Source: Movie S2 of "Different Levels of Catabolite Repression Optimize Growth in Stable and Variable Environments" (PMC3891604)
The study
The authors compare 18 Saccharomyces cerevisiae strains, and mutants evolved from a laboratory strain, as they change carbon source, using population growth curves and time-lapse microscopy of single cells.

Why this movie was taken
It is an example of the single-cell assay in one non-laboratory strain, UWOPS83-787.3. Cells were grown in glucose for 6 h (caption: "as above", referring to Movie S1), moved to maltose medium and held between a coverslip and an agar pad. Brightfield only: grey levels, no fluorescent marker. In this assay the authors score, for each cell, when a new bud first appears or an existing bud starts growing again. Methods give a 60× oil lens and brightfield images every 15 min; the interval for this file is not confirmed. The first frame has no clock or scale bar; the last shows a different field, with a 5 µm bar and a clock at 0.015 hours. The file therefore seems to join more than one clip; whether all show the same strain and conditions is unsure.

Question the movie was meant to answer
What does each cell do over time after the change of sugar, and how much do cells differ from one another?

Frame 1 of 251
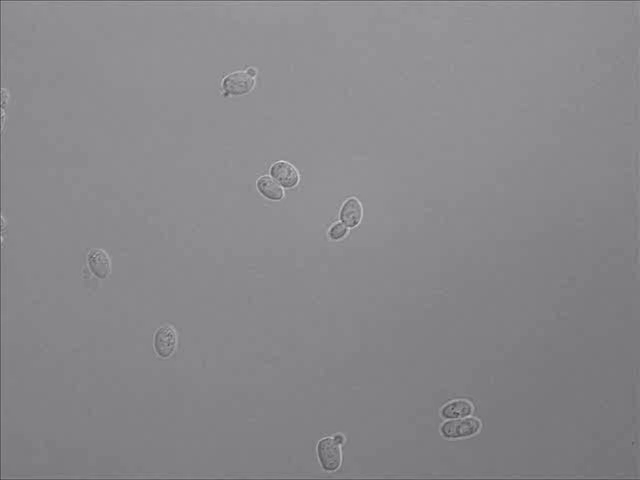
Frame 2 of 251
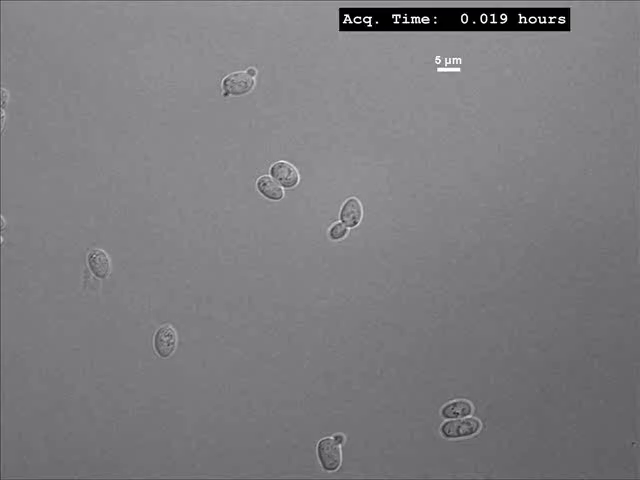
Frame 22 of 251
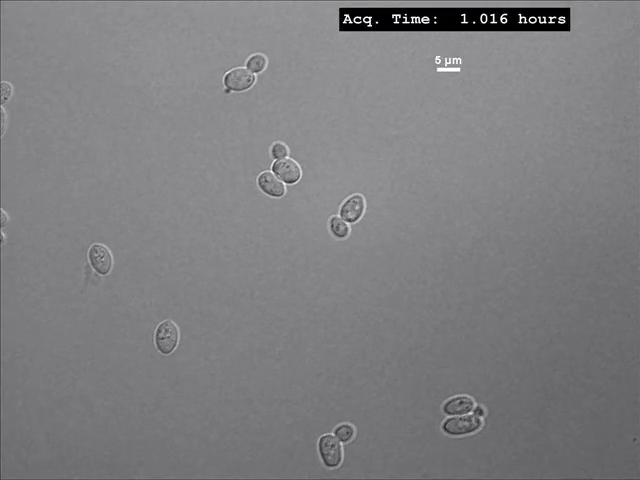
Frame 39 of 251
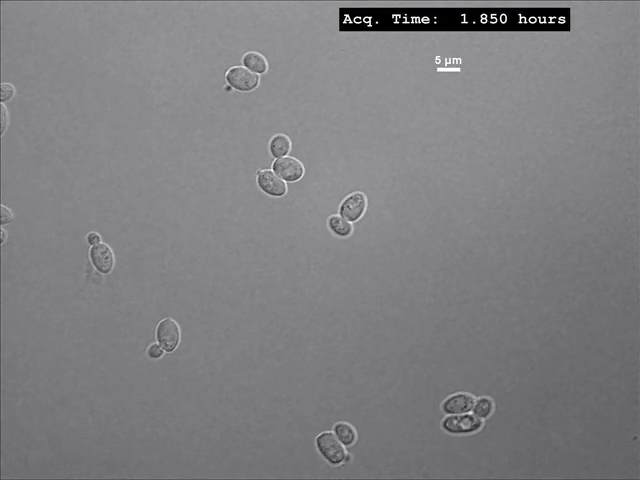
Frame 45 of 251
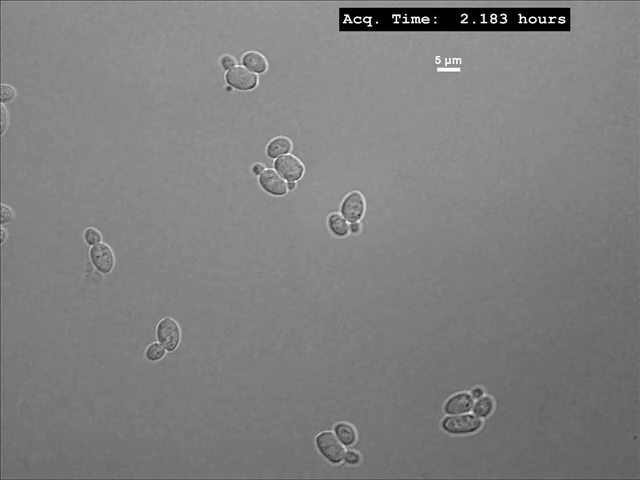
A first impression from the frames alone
The mother furthest through her cycle at the start is the last to rebud. Seen: the mother starting with the largest bud hinges at about 1 h, but a new bud appears beside the junction only near 2.18 h. Mothers starting with small buds rebud earlier, by about 1.85 and 2.02 h, and lone cells bud by about 1.35-1.52 h. Cycle position alone predicts that the large-budded mother should rebud before the small-budded ones. Inference: cells reaching mitotic exit and G1 soon after the switch may be held at Start while metabolism recovers, whereas cells just committed to a cycle use up that time building the bud. This bears on the main unresolved question, cycle stage or metabolic adaptation, but rests on one inverted pair.

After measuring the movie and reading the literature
Largest-budded yeast mother rebudded last of three
After a switch from glucose to maltose, one yeast mother with a large bud made her next bud 10 to 20 minutes later than two mothers with small buds, but she was also the smallest of the three and there is no glucose control, so a special effect of cell-cycle stage is not shown.

What is missing comes first: there is no glucose-to-glucose control, no cell-cycle marker and only one large-budded pair, so the cause cannot be settled here.

The observation itself holds. After the move to maltose, the mother with the largest bud (L) made her next bud after both small-budded mothers, 2 of 2 comparisons. Images are truly 10 min apart. L hinges by 1.02 h and shows a new bud at 2.18 h; the others hinge by 1.52 h and rebud at 1.85 h and 2.02 h. The gap to the nearer rival is a single image, and L's bud beside the junction may have been missed for up to 10 min. The wait after hinging, 1.17 h against 0.50 and 0.33 h, is the sturdier difference. It does not recur in her next cycle.

The proposed hold at Start cannot be general: three cells bud from an unbudded state at 0.35, 0.85 and 1.18 h. Cell size is a plain rival. In eight of nine outlined founders, smaller area goes with a longer wait (rho -0.93; -0.81 if one uncertain bud is assigned to the other cell of its pair). L is smaller than both rivals, and a lone cell of equal area waits the same 1.2 h. All seven groups grow faster after about 1.5 h, though only four of seven first slow down. I infer, at about even odds, ordinary size and nutrient gating during slow early growth. That slowness may be maltose adaptation or the chamber warming, which the supplement says takes two hours.

Several measurements go against this. L's daughter matched B's daughter in area at 2 h yet budded 0.83 h later, so pair-specific slowness or an early-G1 effect stays open. One rival mother's area is imprecise. I did not test whether the size relation persists in later, adapted cycles. In movies S4 and S5 the largest-budded pair resumes first, the opposite order, but in other strains after longer glucose growth.

The authors report that being budded or not did not usefully predict lag escape, and their score counts regrowth of an existing bud, so this rebudding was not measured; Fig 1G does not split cells by stage. The nearest paper I opened, PMC4378612, already shows longer G1 after a glucose downshift and, separately, longer G1 in small-born cells. What remains new is one inverted trio: a modest, confounded case of known behaviour.

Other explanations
1. G1 hold set by cell stage at the switch (first reader), about 18%. For: L entered G1 0.5 h earlier yet rebudded later; her later G1 is short; her daughter is late too. Against: 3 cells pass from unbudded to budded at 0.35, 0.85 and 1.18 h, so no general hold; n=1; confounded with size; reverse order in S4 and S5. Untested without markers. 
2. Pair-specific slowness (inherited state or local conditions), about 17%. For: L mother and daughter both late; the group starts slower than T and B (0.14 v 0.27-0.33/h). Against: T and B held fast-growing small buds, which inflates the comparison; L mother's second cycle is normal. 
3. Chance or detection limit, about 15%. For: one pair, T-L gap one image, L's bud beside the junction. Against: the wait after hinge is at least two-fold longer than either rival's. 
4. Chamber warming or centrifugation rather than sugar: the plate warms over the first 2 h. Cannot be separated from metabolic adaptation as the cause of early slow growth.

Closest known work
Nearest opened: PMC4378612 (passages). After a 2% to 0.01% glucose shift G1 length rises fast and overshoots, unbudded cells can re-initiate G1, and (in another experiment, full Cln3 induction) birth size is negatively correlated with G1 length. Same: long first G1 after a poorer sugar; smaller cells wait longer. Differs: low glucose, not maltose; marked laboratory strain; no comparison by bud size in the passages read. 
PMC7259953 (passages): glucose-to-maltose lag; cell-cycle-linked expression reflects the stage at which cells entered lag; lag of related cells compared. No rebudding order in the passages read. 
PMC6211830 (opening only): history-dependent glucose-maltose lag. PMC5349130 (opening only): review on metabolism and size control. 
Left as new: only this one inverted trio in a short-lag wild strain.

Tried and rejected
Duplicate frames or splice as the source of the order: rejected, the clock advances evenly over frames 2-248. Late bud from the daughter: judged unlikely from position. First segmentation lost some mothers and was replaced by ray outlines. T-daughter and R2 outlines failed and were discarded. First S4 crops missed the cells, redone. Strict size threshold as the whole story: contradicted by the L daughter. My earlier wording that growth falls in all five multi-cell groups was wrong: R rises throughout.

